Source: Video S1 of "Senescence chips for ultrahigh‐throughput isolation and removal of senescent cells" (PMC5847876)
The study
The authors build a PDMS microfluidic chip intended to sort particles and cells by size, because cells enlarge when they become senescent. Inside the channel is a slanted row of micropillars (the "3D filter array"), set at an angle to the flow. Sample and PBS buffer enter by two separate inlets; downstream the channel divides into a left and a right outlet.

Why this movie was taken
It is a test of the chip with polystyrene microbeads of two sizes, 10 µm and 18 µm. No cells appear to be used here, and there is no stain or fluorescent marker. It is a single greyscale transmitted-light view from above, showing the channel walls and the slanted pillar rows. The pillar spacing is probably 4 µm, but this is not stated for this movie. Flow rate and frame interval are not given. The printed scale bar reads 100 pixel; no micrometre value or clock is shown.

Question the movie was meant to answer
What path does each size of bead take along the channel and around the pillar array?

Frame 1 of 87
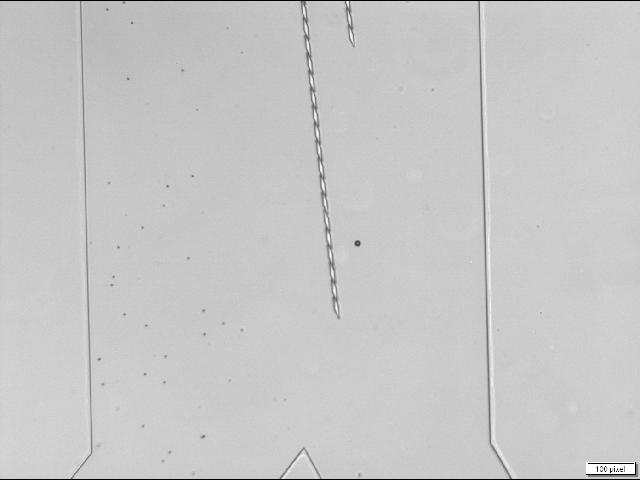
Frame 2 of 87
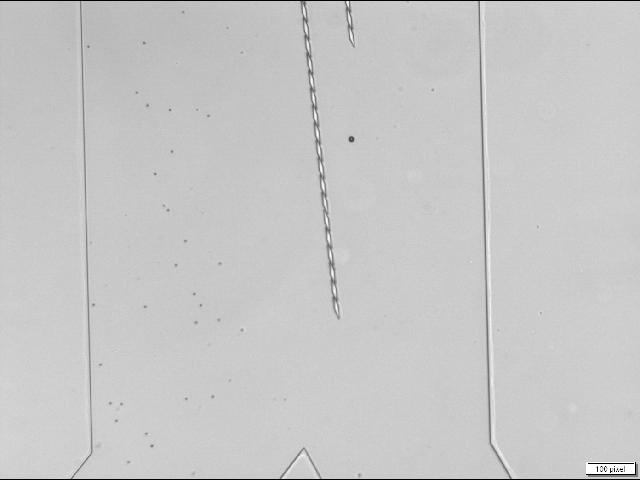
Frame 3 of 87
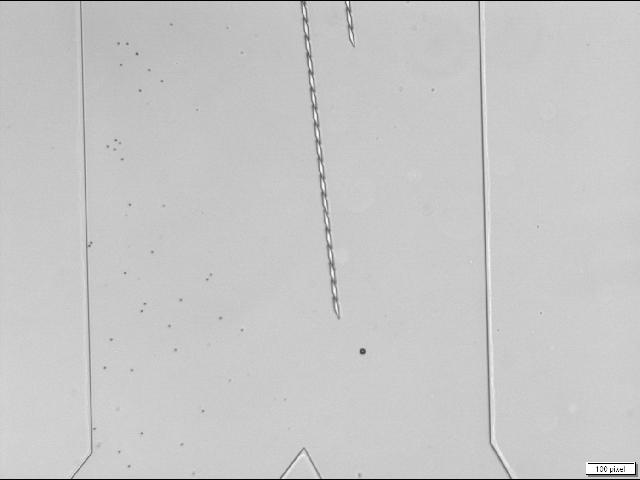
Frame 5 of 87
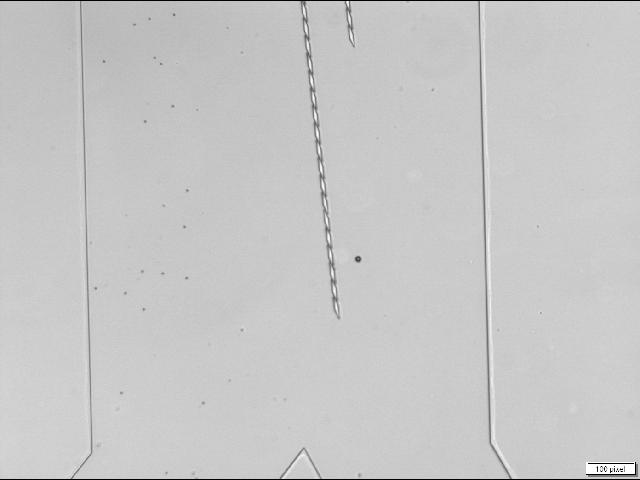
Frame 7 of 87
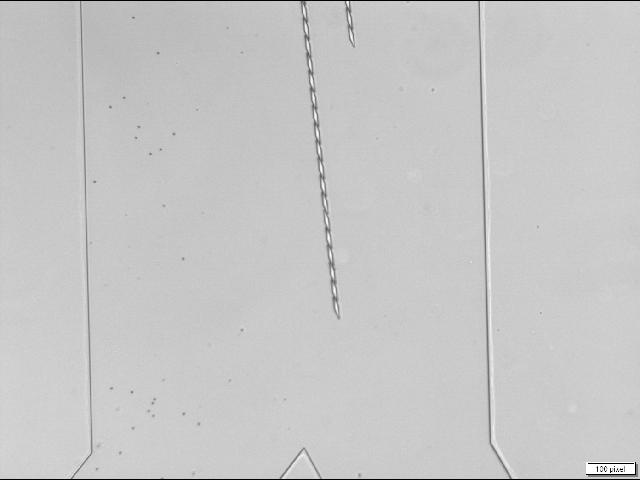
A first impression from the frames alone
The 18 µm beads drift toward the long row relative to the narrowing lane, suggesting fluid leaks through or around that row. Seen: free large beads at different distances (frames 2, 8, 59, 65 and 66 upstream; 31, 47 and 68 near the row's end) fall on one line. Upstream, the bead lies about a fifth of the way from the long row to the right wall; beside the last pillars, only about a sixth. Established: in a shallow laminar channel with an impermeable slanted wall, a streamline should keep roughly the same fractional position as the lane narrows. With no barrier, it would run parallel to the channel walls. Inference: the observed line lies between these limits, so some fluid on the right probably crosses leftward. The large bead then acts as a tracer of a cross-flow that cannot be seen directly, and that cross-flow could carry small particles across upstream. The fractions are read by eye from the contact sheets.

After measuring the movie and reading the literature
Large beads reveal flow seeping through the filter
After leaving a short filter row, the large beads drift towards the longer slanted row of pillars along a path that fits a roughly half-leaky row, which is how the authors say they built it.

The chip sorts by size: slanted rows of pillars hold back big particles while fluid and small ones pass. The reader saw big beads, freed from the shorter row, close in on the longer row faster than the narrowing lane should allow, and inferred that fluid leaks across it.

What could not be tested comes first. Nothing in the movie shows fluid crossing directly, the flow rate is unknown, and the 10 µm beads on the far side are too spread out to decide. The only other movie has no free lane. The leak is therefore inferred from one path in one chip.

Seen: all 29 free sightings, from at least 17 beads, follow one narrow path. The bead's position between row and right wall falls from 0.249 past the short tip to 0.200 halfway and 0.166 beside the last pillars. A constant fraction from halfway on would put the beads 30.6 px from the row at y=310; they are at 25.0. The claim of one straight line is wrong. Just past the short tip the beads move left even against the image axis, outside both limits the reader proposed, probably because neighbouring lanes even out there. Only below about y=120 does the path lie between the limits.

Inferred: a depth-averaged flow simulation with free inflow and outlet split fits the path to 0.3 px when rows are partly permeable, against 1.05 px for impermeable and 1.15 px for absent rows. A finer grid agrees, and an intermediate resistance won 40 of 40 bootstraps. Crossing is then about 54-65% of the no-row value. Against this, imposing uniform inflow leaves 0.52 px rms and errors up to 1.1 px, so the amount depends on upstream flows that nobody recorded.

By eye, the paper's printed cell stack has a similar path, 0.22 falling to 0.16 (Fig 2b-ii right).

Known already: leakage is this chip's working principle. The text says small cells cross both between pillars and vertically; the supplement says pillars are unbonded, so a gap opens beneath them, and simulates the flow. Fig 2b-ii left is this movie stacked, showing the path. A slanted-weir device works alike (PMC6406949).

Conclusion: the inference is very likely right, about 90%, but recovers the stated design. Only a number is new: roughly half to two thirds transparency, and by rough scaling a 5.5-7 µm gap. Whether fluid goes between or under the pillars remains untested.

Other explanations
1) Impermeable row, with drift caused only by lanes evening out past the short tip and by the outlet split. It shapes both ends of the path but leaves 1.05 px rms and won 0 of 40 bootstraps; about 5%. 2) Row with no effect: 1.15 px rms, 0 of 40 bootstraps; about 1-2%. 3) Inertial or wall lift on the bead: near a barrier it should push the bead away, opposite to the drift; not simulated; under 5%. 4) Artefact (blur, camera drift, spliced frames): beads are nearly round, no repeated frames, and the sightings agree to a fraction of a pixel; under 1%. 5) Leak through slits or under pillars: cannot be told apart here.

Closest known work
Nearest is the source, PMC5847876 (opened): same chip, same leak by design, same path shown in Fig 2b-ii; differs only in not measuring it. PMC6406949 (opened, passages read): slanted weir with a 7 µm gap, small cells cross and large ones are guided along, pressure and streamlines simulated near the weir; no leak estimate from free beads in the passages read. PMC4873827 (opened, passages read): pillar sieve with streamline simulation and oscillating flow. PMC6680991 (search listing only): fluid drawn off sideways through small openings. What is left as new is only a number, the leak fraction.

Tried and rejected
Small-bead cloud as independent tracer: does not discriminate. Frame-to-frame tracking of large beads: steps vary from about 55 to 320 px, so sightings were pooled and only a minimum bead count is given. Movie s003 as a repeat: no row tip or free lane; its object lists are contaminated by row-edge and post-edge intensity changes, including two hits at x=542, and are not used as evidence. Single straight line: rejected. Six literature searches gave related designs but no listing of a leak measured from bead paths. A check failed and gave no result.

